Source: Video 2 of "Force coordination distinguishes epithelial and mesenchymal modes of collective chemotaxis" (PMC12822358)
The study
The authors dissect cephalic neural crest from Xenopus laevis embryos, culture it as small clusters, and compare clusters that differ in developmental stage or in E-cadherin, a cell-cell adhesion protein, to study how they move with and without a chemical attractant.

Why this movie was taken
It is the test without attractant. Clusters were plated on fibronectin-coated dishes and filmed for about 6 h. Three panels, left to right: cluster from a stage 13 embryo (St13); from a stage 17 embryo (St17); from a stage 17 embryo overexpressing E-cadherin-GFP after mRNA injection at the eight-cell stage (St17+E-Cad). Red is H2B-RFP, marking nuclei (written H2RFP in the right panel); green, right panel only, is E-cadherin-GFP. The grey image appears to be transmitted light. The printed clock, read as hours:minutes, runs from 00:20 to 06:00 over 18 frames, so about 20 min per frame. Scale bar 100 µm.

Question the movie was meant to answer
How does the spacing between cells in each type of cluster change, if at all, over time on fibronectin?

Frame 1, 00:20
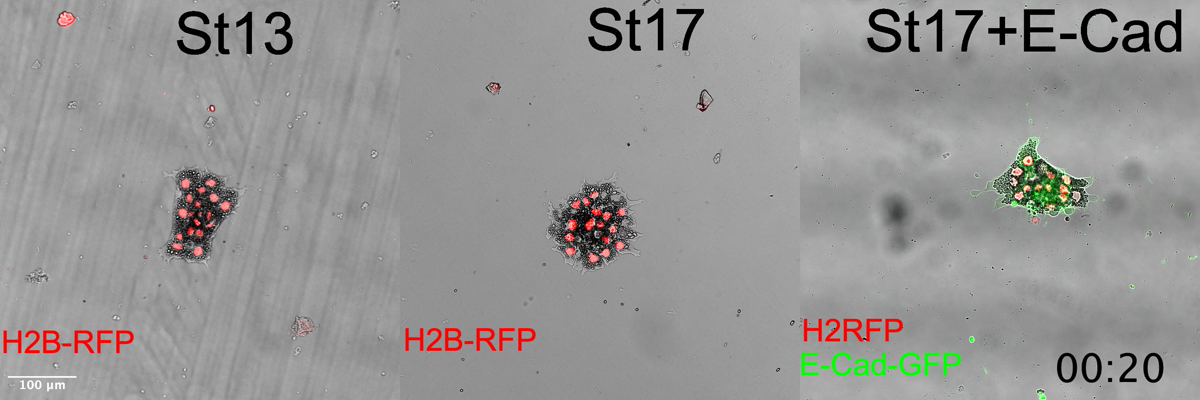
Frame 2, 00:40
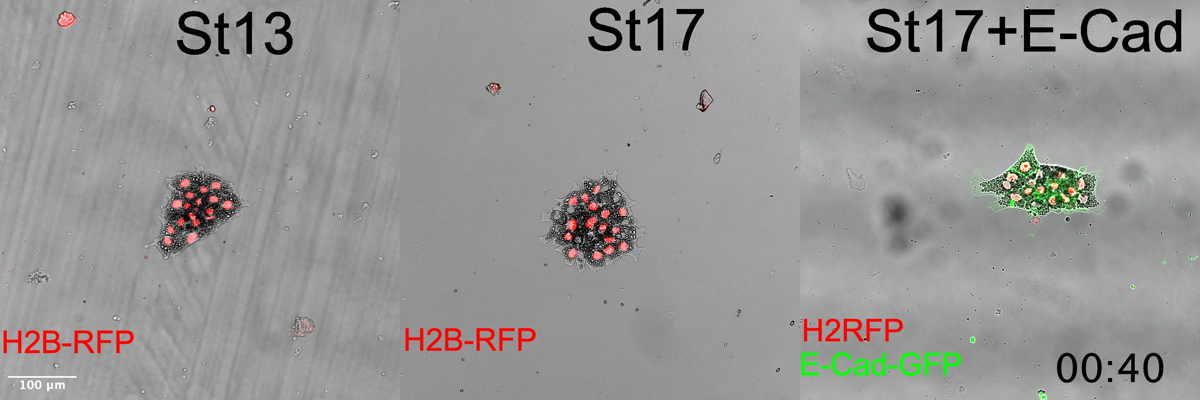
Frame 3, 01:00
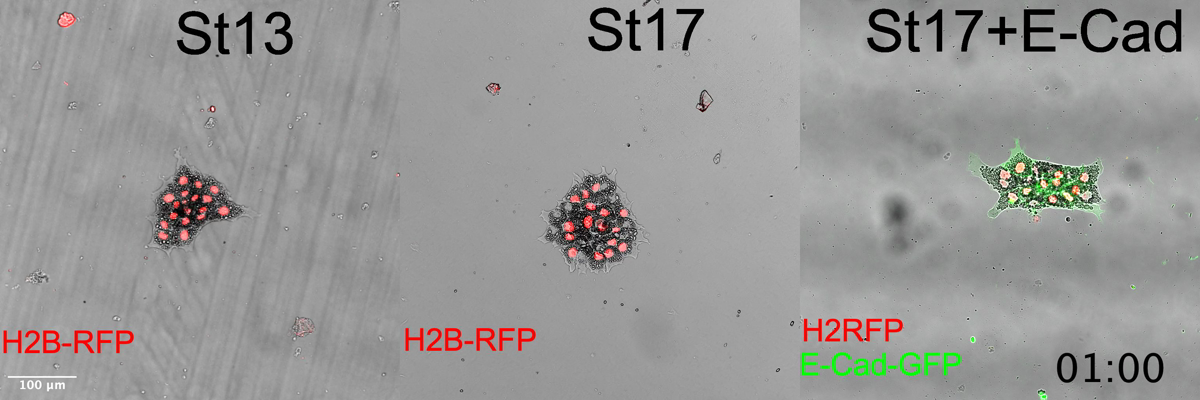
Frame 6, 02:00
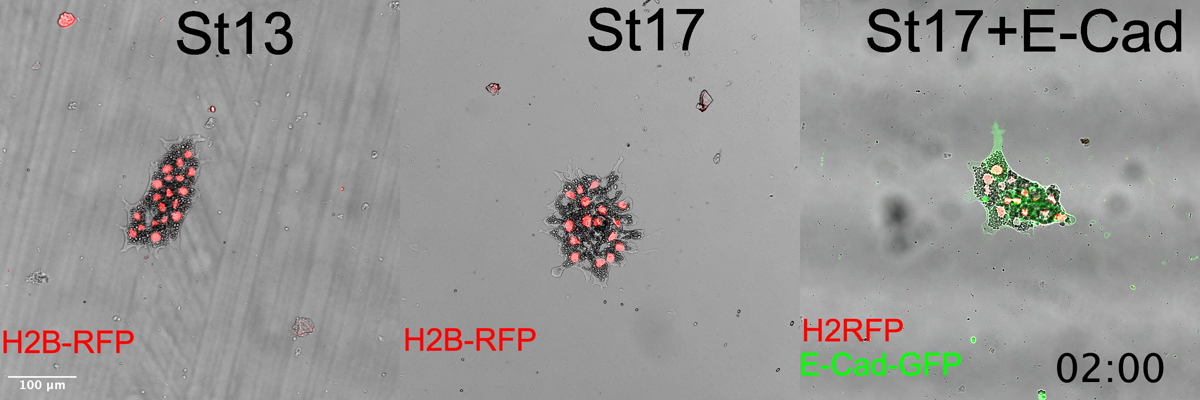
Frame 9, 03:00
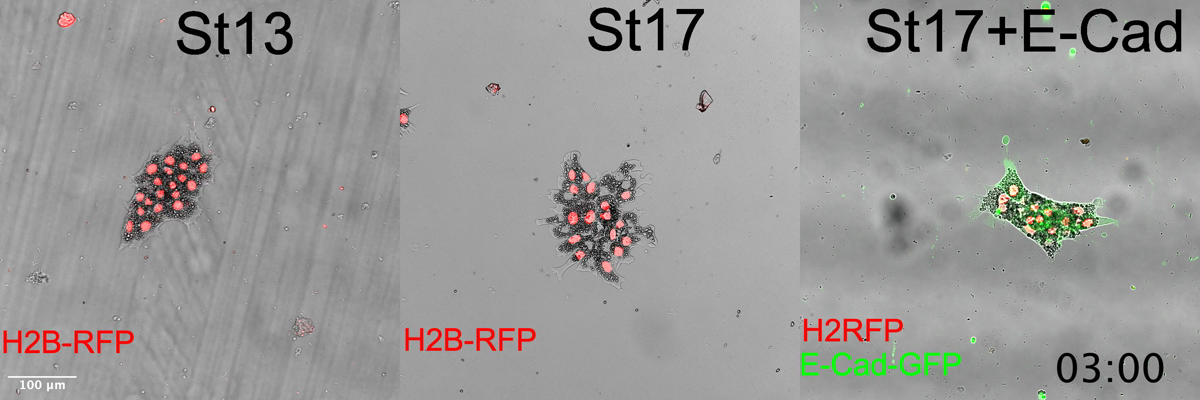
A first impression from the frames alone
Stage 13 cells stay cohesive at a culture age when they might be expected to catch up with stage 17. Stage 13 cells show no clefts or departures up to 06:00, while stage 17 cells have rim clefts by 02:00. In the standard Xenopus staging table, stages 13 and 17 are about 4 h apart at 22 to 24 °C, so if the culture was that warm a stage 13 cluster at 06:00 would be about as old as a stage 17 cluster at 02:00. Its smooth spindle then suggests that maturation toward dispersal is slowed or stopped after dissection, or needs embryonic signals. The culture temperature is not given, and cooler medium would remove the mismatch.

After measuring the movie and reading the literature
Younger neural crest clusters stay together for six hours
Frog neural crest clusters taken from younger embryos hold together for the whole 6 h film while older ones break apart, but at the stated 19 °C room temperature 6 h is about the time the younger cells need just to reach the older cells' starting age, so the film cannot show whether their development stalled.

First, what could not be tested: whether crest cells isolated at stage 13 stop maturing. That needs films beyond their stage 17-equivalent age, staining beside sibling embryos, and a recorded temperature. No movie or figure here has them.

Neural crest cells begin as an E-cadherin-rich sheet and scatter after losing that adhesion. The first reader saw that a stage 13 cluster never scattered and suggested that by 06:00 it was old enough to do so.

The observation holds in 2 of 2 stage 13 clusters filmed without attractant. In the main movie the cluster is one piece in 18 of 18 frames, solidity 0.87-0.95, with nuclear spacing 19.2 to 19.4 µm. Stage 17, measured identically, falls from solidity 0.89 to 0.28 as spacing rises from 19.0 to 32.3 µm. Video 1 agrees, and the paper plots the same in 14 and 10 stage 13 clusters.

The age argument does not settle anything. The paper gives 19 °C as room temperature, although not the microscope chamber's. The 4 h between stages 13 and 17 at 23 °C (established knowledge) becomes about 6 h at 19 °C with Q10 near 2.8 (inference). At 06:00 the stage 13 cluster is then about as old as a freshly plated stage 17 cluster, which is compact. If the chamber was at 23 °C, the main-movie cluster would be due at 06:00 to 07:00 depending on the criterion, and the Video 1 cluster at about 5:40-5:50, which it passed without clefting by 6:10. That last point goes mildly against normal ageing, if the culture was warm.

Stage 15 clefts 1.5-1.7 h after stage 17 in Video 1, near the embryonic interval. But this is one cluster per stage, and the two stage 17 clusters themselves differ by 1.2 h, so the lag is only suggestive.

The stall idea survives on one figure. Stage 13 explants keep about 0.84 of starting E-cadherin at 10 h (Fig S2F, n = 10), against 0.45-0.5 in stage 17 explants. The authors use this to show cells stayed epithelial during chemotaxis. The embryo reference is uncertain: Fig 1Q shows E-cadherin high early and low late, but text and Methods disagree on whether stage 17 is early. Scarpa 2015 reported weak dispersal of stage 15 explants at 500 min.

Seen: cohesion. Untested: its cause in terms of developmental timing. Verdict: a real, already published observation; a film too short to test the stall; one modest open question.

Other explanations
(1) E-cadherin loss is slowed, or needs embryonic signals, after early dissection: about 30%, untested. For: Fig S2D-F, about 0.98, 0.89, 0.84 at 0, 4, 10 h (n = 10 per time, read by eye); stage 15 explants dispersed less than stage 19 at 500 min in PMC4552721 (n = 23 and 10). Against: St15 does disperse in Video 1 (1 of 1) and Fig S1C (n = 10, intermediate); Fig S2F drifts down; normalisation differs between panels; no sibling control; and the embryo reference is unclear: E-cadherin is about 0.95 in 'early' and 0.3 in 'late' crest in vivo (Fig 1Q), but the text and legend put stage 17 in 'late' while Methods call stage 17 'early'.
(2) Stage differences other than age, such as cluster size, adhesion or plating: about 10%. The authors themselves name developmental confounders. Against: main-movie clusters match in detected nuclei (about 16) and starting spacing (19 µm), and St13 is motile. In Video 1 St13 starts larger (13,372 px against 7,658 for St17), so size is not matched there.
(3) Frozen frames, focus or segmentation: under 1%.

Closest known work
Nearest: PMC12822358, the source (opened): same observation with n, plus E-cadherin to 10 h. 
Nearest independent paper: PMC4552721, Scarpa 2015 (opened): stage 15 against stage 19 Xenopus explants on fibronectin; premigratory explants disperse less at 500 min and E-cadherin suppresses contact inhibition of locomotion. Same phenomenon, longer film, later stages; no age-matching discussion in the passages read. 
PMC5536867, Bahm 2017 (opened): stage 18 explants disperse; PDGF-A and its receptor, both made by the crest, promote this through N-cadherin. 
PMC10479893, MMP28 2023 (opened): MMP28 from neighbouring placodes is required for crest EMT and ex vivo dispersal, without changing E-cadherin level; does not test early isolation. 
PMC11703202 (opened): temperature scaling only. 
Left as new: only the question of age-matching, with no result. Nine searches found no paper filming St13 crest past its St17-equivalent age; Dev Cell and Nature papers outside the open library could not be checked.

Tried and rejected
Video 3 as a longer St13 test: Fig 2D labels the field 4 h and 10 h and the cluster stays massed, but SDF1 is present, St17 also stays massed, and the offset between the figure labels and the movie clock is unclear. 
Early Video 1 segmentations mis-segment dark centres at the start; a check also gave St13 solidity 0.79 at 06:00. A check corrects these and gives 0.84-0.86 then. Late St13 rims in Video 1 are more scalloped and one rounded cell sits at the edge, but no cell has migrated away. 
Using the St15-St17 lag as proof of a normal clock was rejected after a check showed a 1.2 h spread between two St17 clusters. St15 solidity also plateaus and rises slightly at the end (0.63-0.65 to 0.66-0.70). The earlier report counted ten searches; there were nine.

